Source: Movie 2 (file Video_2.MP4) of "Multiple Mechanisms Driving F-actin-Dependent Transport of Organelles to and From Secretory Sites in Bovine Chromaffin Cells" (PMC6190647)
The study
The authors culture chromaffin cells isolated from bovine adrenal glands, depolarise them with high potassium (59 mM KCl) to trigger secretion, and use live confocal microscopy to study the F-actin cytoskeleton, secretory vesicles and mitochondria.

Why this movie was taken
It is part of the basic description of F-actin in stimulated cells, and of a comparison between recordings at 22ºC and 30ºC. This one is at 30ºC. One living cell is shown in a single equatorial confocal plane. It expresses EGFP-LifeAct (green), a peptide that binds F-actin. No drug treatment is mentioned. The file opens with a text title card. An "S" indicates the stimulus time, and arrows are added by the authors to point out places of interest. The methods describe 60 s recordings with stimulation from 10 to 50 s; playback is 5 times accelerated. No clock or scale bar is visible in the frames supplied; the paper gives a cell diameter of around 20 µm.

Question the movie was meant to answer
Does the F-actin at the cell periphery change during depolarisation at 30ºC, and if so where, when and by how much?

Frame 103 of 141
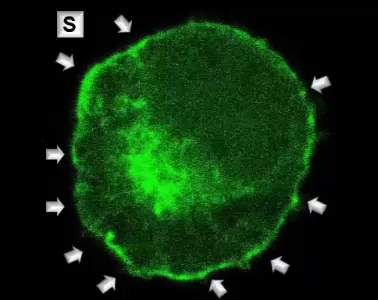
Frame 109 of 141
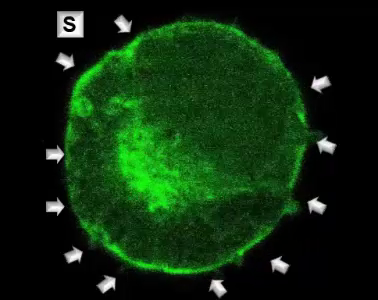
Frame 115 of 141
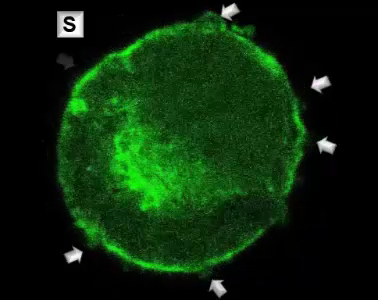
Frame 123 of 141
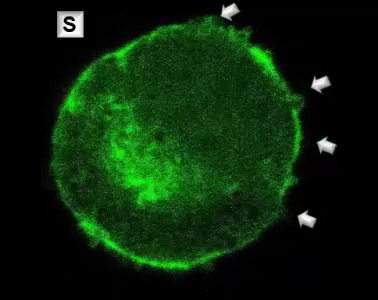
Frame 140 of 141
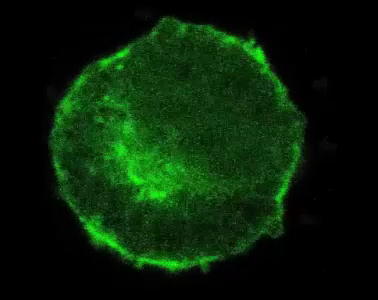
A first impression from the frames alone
An actin ring forms from puncta against the cortex, then fills into a solid focus that stays. Frames show faint puncta or a small ring at the inner face of the thick band (102-106), a clear ring with a dim centre touching the cortex (109), a solid bright focus (113-117), and a dimming wedge still at the edge (121-141). At about 1.5 µm (assuming a 20 µm cell) it is far larger than a dense-core vesicle. Inference: actin may coat and compress a large endocytic vacuole, a compound-fusion cavity or a closing membrane fold. The ring appears as the adjacent band thins, so the band could supply the filaments. The focus is never seen to detach, which argues against simple inward transport.

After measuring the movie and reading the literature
Actin ring at cell edge fills in
After stimulation of this adrenal cell, a ring of actin about a micrometre wide appears just under the cell edge and within about 15 seconds becomes a solid bright spot; the paper's own supplement already shows the same kind of event in another cell.

The cause of this ring cannot be tested here: there is no membrane or fluid marker, no z-stack and no unstimulated movie. What can be said is that the event is real and that the paper already shows its kind.

Depolarised chromaffin cells fuse many granules, recover the added membrane, and rebuild cortical actin meanwhile. In Movie 2, one patch beneath the left lobe shows a thin actin ring from about frames 99-101, a thick-walled ring by 107-109, a solid focus by 113-118, and a fading wedge to the end. Relative to the nucleus, the centre rises from 1.28 at frame 101 to 3.87 at 116, the rim from 2.06 to 3.56, and the centre overtakes the rim at frame 114. Frames are not repeated and bleaching runs the other way. The automatic score is clear at 101 and 107, but it is confounded before 99 and fails at 108-110, where the ring rests on inspection. Size is about 0.8-1.4 µm.

Rings appear in 3 of 6 movies including this one; 2 of the 3 become solid. In Movie 6 a dark hole precedes the actin rim, which then closes with a granule marker attached. In Movie 3 a diffuse patch at the base of a spike opens into a ring and stays open. None was seen at 22°C or with mutant myosin light chain, in one cell each.

An actin coat around a membrane cavity remains the best guess, at about 50%, and a specifically endocytic cavity about 30%. Hole before coat was seen in 1 of 3 rings, was absent in Movie 2 and reversed in Movie 3. Shrinkage was measurable only in Movie 6, from 14 to 12 px before the fit became unreliable. A fold, cup or membrane-free actin cage is not excluded. The suggestion that the neighbouring band supplies the filaments is not supported: that band holds at 3.1-3.35 of reference while the ring fills and drops later.

The source text reports the appearance of rings, and Additional Figure 2, with Movie 6, shows no ring, then a ring, then a solid focus. It does not mention the Movie 2 example. Figures 5-9 were not viewed as images. Actin coats on endocytic vacuoles and fused granules are described in other secretory cells. What is left as new is one more example with measurements.

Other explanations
1. Compound-fusion or swollen fused-granule cavity with an actin coat (about 20%, included in the 50%). For: an NPY-positive vesicle touches the Movie 6 ring (1 of 1 ring with a granule marker). Against: no red cargo fills the lumen, and the review ties such coats to micrometre-size granules.
2. Oblique cut through a surface fold, ruffle, retracting bleb or closing cup (about 25%). For: Movie 2's ring sits at the edge of a retracting lobe; Movie 3's forms at the base of a surface spike; expansions at 30°C can look like hollow domes (Figure 4C). Against: in Movie 6 the hole is round and inside the cortex. Not excluded without z-stacks.
3. A cytoskeletal cage with no membrane, as the authors' cavity wording implies (about 20%). For: cavities change size with stimulation; Movie 3's patch-to-ring order fits remodelling of an actin mass. Against: a round shell that closes is unlike the angular mesh of Movie 5.
4. Noise, compression, saturation or bleaching (under 5%): visible over more than 10 frames, wrong sign for bleaching.

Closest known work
Nearest, opened: PMC6190647 (the source). Same cells, probe, stimulus and ring-to-solid sequence in another cell, with an NPY marker added. What is left as new: only one more example (Movie 2) and measurements.
PMC6023832 (opened, passages): F-actin coats large endocytic vacuoles in pancreatic acinar cells; different cell and trigger.
PMC8931529 (opened, passages): review; actin is required for bulk endocytosis at nerve terminals; no ring-to-focus sequence in the passages read.
PMC7348895 (opened, passages): review; actin coats assemble on fused vesicles and contract, in large-granule cells.
Abstract openings only, not opened: PMC4359923 (coat contraction, alveolar cells), PMC3388092 (Lifeact-EGFP coats, acinar cells), PMC4686765 (Arp2/3 and vesicle actin in vivo), PMC5013665 (chromaffin cells, actin and merging of small vesicles).
A recalled paper on an actomyosin II ring constricting bulk endosomes in neurosecretory cells was not found and is only a lead. A review titled on the F-actin cortex and bulk endocytosis in neurosecretory cells (Meunier and Gutierrez 2016) appears in a reference list and was not opened.

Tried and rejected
Automatic S-icon timing failed for Movies 2 and 6, so stimulus times rest on the images. Ring scores before frame 99 are confounded by the bright band, and scores at 108-110 fail although the ring is visible. Radius shrinkage in Movie 2 is unmeasurable because the fit hits its limit. Band-to-ring transfer was tested only with a crude upper-band intensity and not supported. Repeated frames, saturation and bleaching were checked and rejected. The search for a bulk-endosome actomyosin ring returned mainly cytokinesis papers.

